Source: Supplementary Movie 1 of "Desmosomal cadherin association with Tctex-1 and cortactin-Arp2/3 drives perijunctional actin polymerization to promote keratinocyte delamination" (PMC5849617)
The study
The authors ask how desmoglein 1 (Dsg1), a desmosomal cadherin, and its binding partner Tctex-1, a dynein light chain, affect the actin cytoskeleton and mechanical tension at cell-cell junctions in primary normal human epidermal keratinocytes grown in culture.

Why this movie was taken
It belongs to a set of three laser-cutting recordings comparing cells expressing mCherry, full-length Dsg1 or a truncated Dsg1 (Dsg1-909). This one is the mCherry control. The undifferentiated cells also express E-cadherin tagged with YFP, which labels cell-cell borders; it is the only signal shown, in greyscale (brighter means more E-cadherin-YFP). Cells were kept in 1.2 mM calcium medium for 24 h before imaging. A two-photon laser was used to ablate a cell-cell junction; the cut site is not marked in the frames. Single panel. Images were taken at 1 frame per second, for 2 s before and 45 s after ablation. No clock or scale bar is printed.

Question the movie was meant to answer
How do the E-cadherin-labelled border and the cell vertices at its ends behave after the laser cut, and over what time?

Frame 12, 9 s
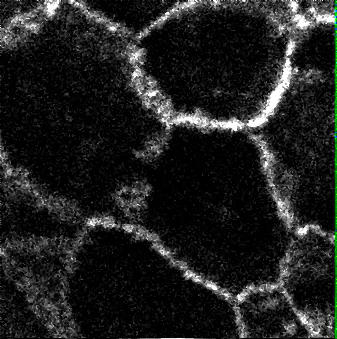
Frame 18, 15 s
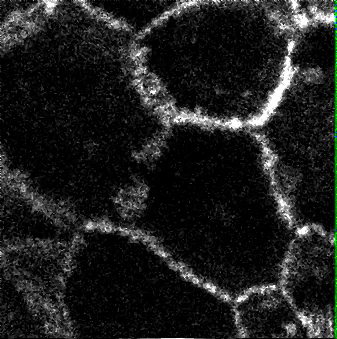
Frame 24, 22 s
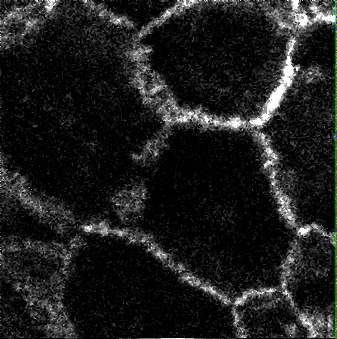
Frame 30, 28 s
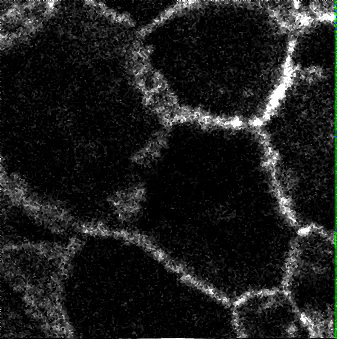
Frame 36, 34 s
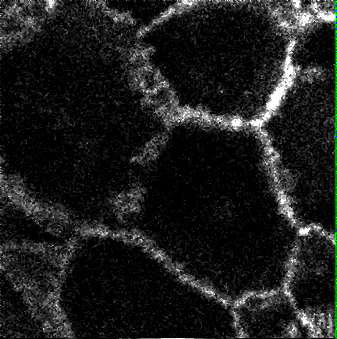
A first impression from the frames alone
Only one of the two cells sharing the cut contact has its other borders blur and fade. Seen: from about 7 s the neighbour's contact with the rounded cell broadens and dims. Its upper-left border goes from a fairly crisp line to a diffuse band, and the node where these two meet loses brightness. The central cell shared the same cut, yet its right and lower-right borders stay narrow and bright. The notes treat one broadened border as a local effect, but the pattern seems to follow the whole perimeter of one cell. Inference: the laser may have damaged that cell's membrane or cortex more, so its walls slacken or tilt, or its cortical tension falls cell-wide. The main alternative is a focal tilt across that side of the field, because borders of other cells there are also diffuse.

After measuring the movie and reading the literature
Both cells beside the cut expand; borders dim
In one recording, after a laser cuts the contact between two skin cells, the other borders of both cells move outward over 45 seconds and most of them dim, perhaps because they tilt or slip out of the imaged plane, which could not be tested.

The claim that only one of the two cut cells loses its crisp borders did not hold. The tests that would decide why borders dim, a z-stack and a wound dye, cannot be run on this file.

The change itself is real. On the left cell, the contact with the rounded cell widens from 19 to 32 pixels and its peak falls to 0.41; the upper-left border falls to 0.53; the lower-left border, already diffuse, to 0.79. Odd and even frames agree closely. But 6 of 7 segments of the central cell also dim to 0.85 or less, against 3 of 3 on the left cell and 1 of 4 on borders belonging to neither. The left cell has the strongest fades; with so few segments the two cells are not statistically different (p 0.17).

Both cut cells also push outward, in 10 of 10 segments, by 7-20 pixels; the central cell's area grows about 1.3-fold, with its cut side drawn by hand. The four non-cut segments move too, by 3-13 pixels, so movement does not separate the groups (p 0.11). Most neighbours shrink, and uniform dilation about the cut fits badly.

My explanation, inferred, is that both cells relax or enlarge and their walls become oblique or leave the plane. The contact with the rounded cell fits: it opens into two ridges while keeping 96% of its signal to frame 14. Its later fall to 65% does not fit tilt alone. Bleaching is unlikely, since several borders keep their brightness. A focal shift is a real rival: leaving out one border, fading follows horizontal position (rho 0.74), but that border, on the far left, brightens 1.5-fold, and over all 14 neither position nor displacement is significant.

In the Dsg1-909 movie, 8 of 8 segments move outward and 6 fade, while two on one cut cell end brighter; only one of its two cut cells is clearly larger. In the Dsg1-FL movie 1 of 5 fades, barely. One movie per condition allows no statement about Dsg1.

The paper plots vertex separation only. Its Fig. 6a mCherry strips do show part of the broadening contact, without comment; the other borders are not shown. In Xenopus, cell expansion after a medial-apical cut is already published. What remains is a modest caution: in this movie, vertex separation comes with expansion of both cells sharing the cut. Its cause is untested.

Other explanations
(1) Left cell alone wounded or slackened (the reader's reading). For: its three segments include the two strongest fades (0.41, 0.53) and two of the three largest movements plus A. Against: 6 of 7 central-cell segments dim too and all 7 move outward. About 10%. A graded version, both affected but the left more, is not excluded. (2) Focal tilt or z-shift over the left of the field. For: without H, fade follows horizontal position (rho 0.74, p 0.004) better than displacement (-0.52, p 0.07) or distance from cut (0.46, p 0.11); without H and C, 0.87. This partly meets the reader's own refuting test. Against: with all 14 segments position is not significant (0.42, p 0.14); far-left H brightens 1.5-fold; K beside B stays narrow. About 20% as main cause; dropping H is post hoc. (3) Bleaching: E and I keep 0.95-0.97 and F2 1.07; Movie 2 mean 38.5 to 37.7. Under 5% as main cause, though a contribution is possible (main movie mean 33.5 to 27.4). (4) Real separation of membranes or E-cadherin loss at A: fits two ridges and the 35% late loss; not excluded. (5) Ordinary recoil with passive strain: would also make both cut cells longer along the cut (1.18) and is not separable from active relaxation.

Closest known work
PMC6424563 (anillin, Xenopus, eLife 2019; opened) is nearest. Same: after laser cutting of medial-apical actin the cell expands apically, with strain maps of local expansion and contraction in surrounding tissue; they conclude that tension across the apical surface influences junction recoil. Differs: expansion was measured after a medial cut in one cell, with F-actin imaging; the passages I read do not measure other borders of the two cells sharing a cut junction, or their dimming. Left as new: only the record, in one keratinocyte movie, that both cells sharing a cut contact expand while most other borders dim. Abstract only, not opened: PMC10366990 (recoil protocol), PMC6550071 (Numb, ablation for cortical tension). Ten word-match searches found no closer paper, which is weak evidence of absence.

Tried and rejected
Ridge-tracked widths locked on one edge of split contact A; not used. First watershed leaked through the cut; areas not used. Movie 2 cell areas still leak; not used. Fixed-polygon sums for G and B partly reflect borders leaving the polygon. Movie 3 right-cell area is noisy (0.93-1.09). Lower-right segment M lies next to other bright structures, so its late width is uncertain. Uniform dilation and radial-flow models about the cut, with shift, fitted badly (R2 -1.11 to 0.00); this argues against simple magnification, not against a local z-shift. Ownership, displacement, position and distance tests on 14 non-independent segments: none is significant over the whole set.

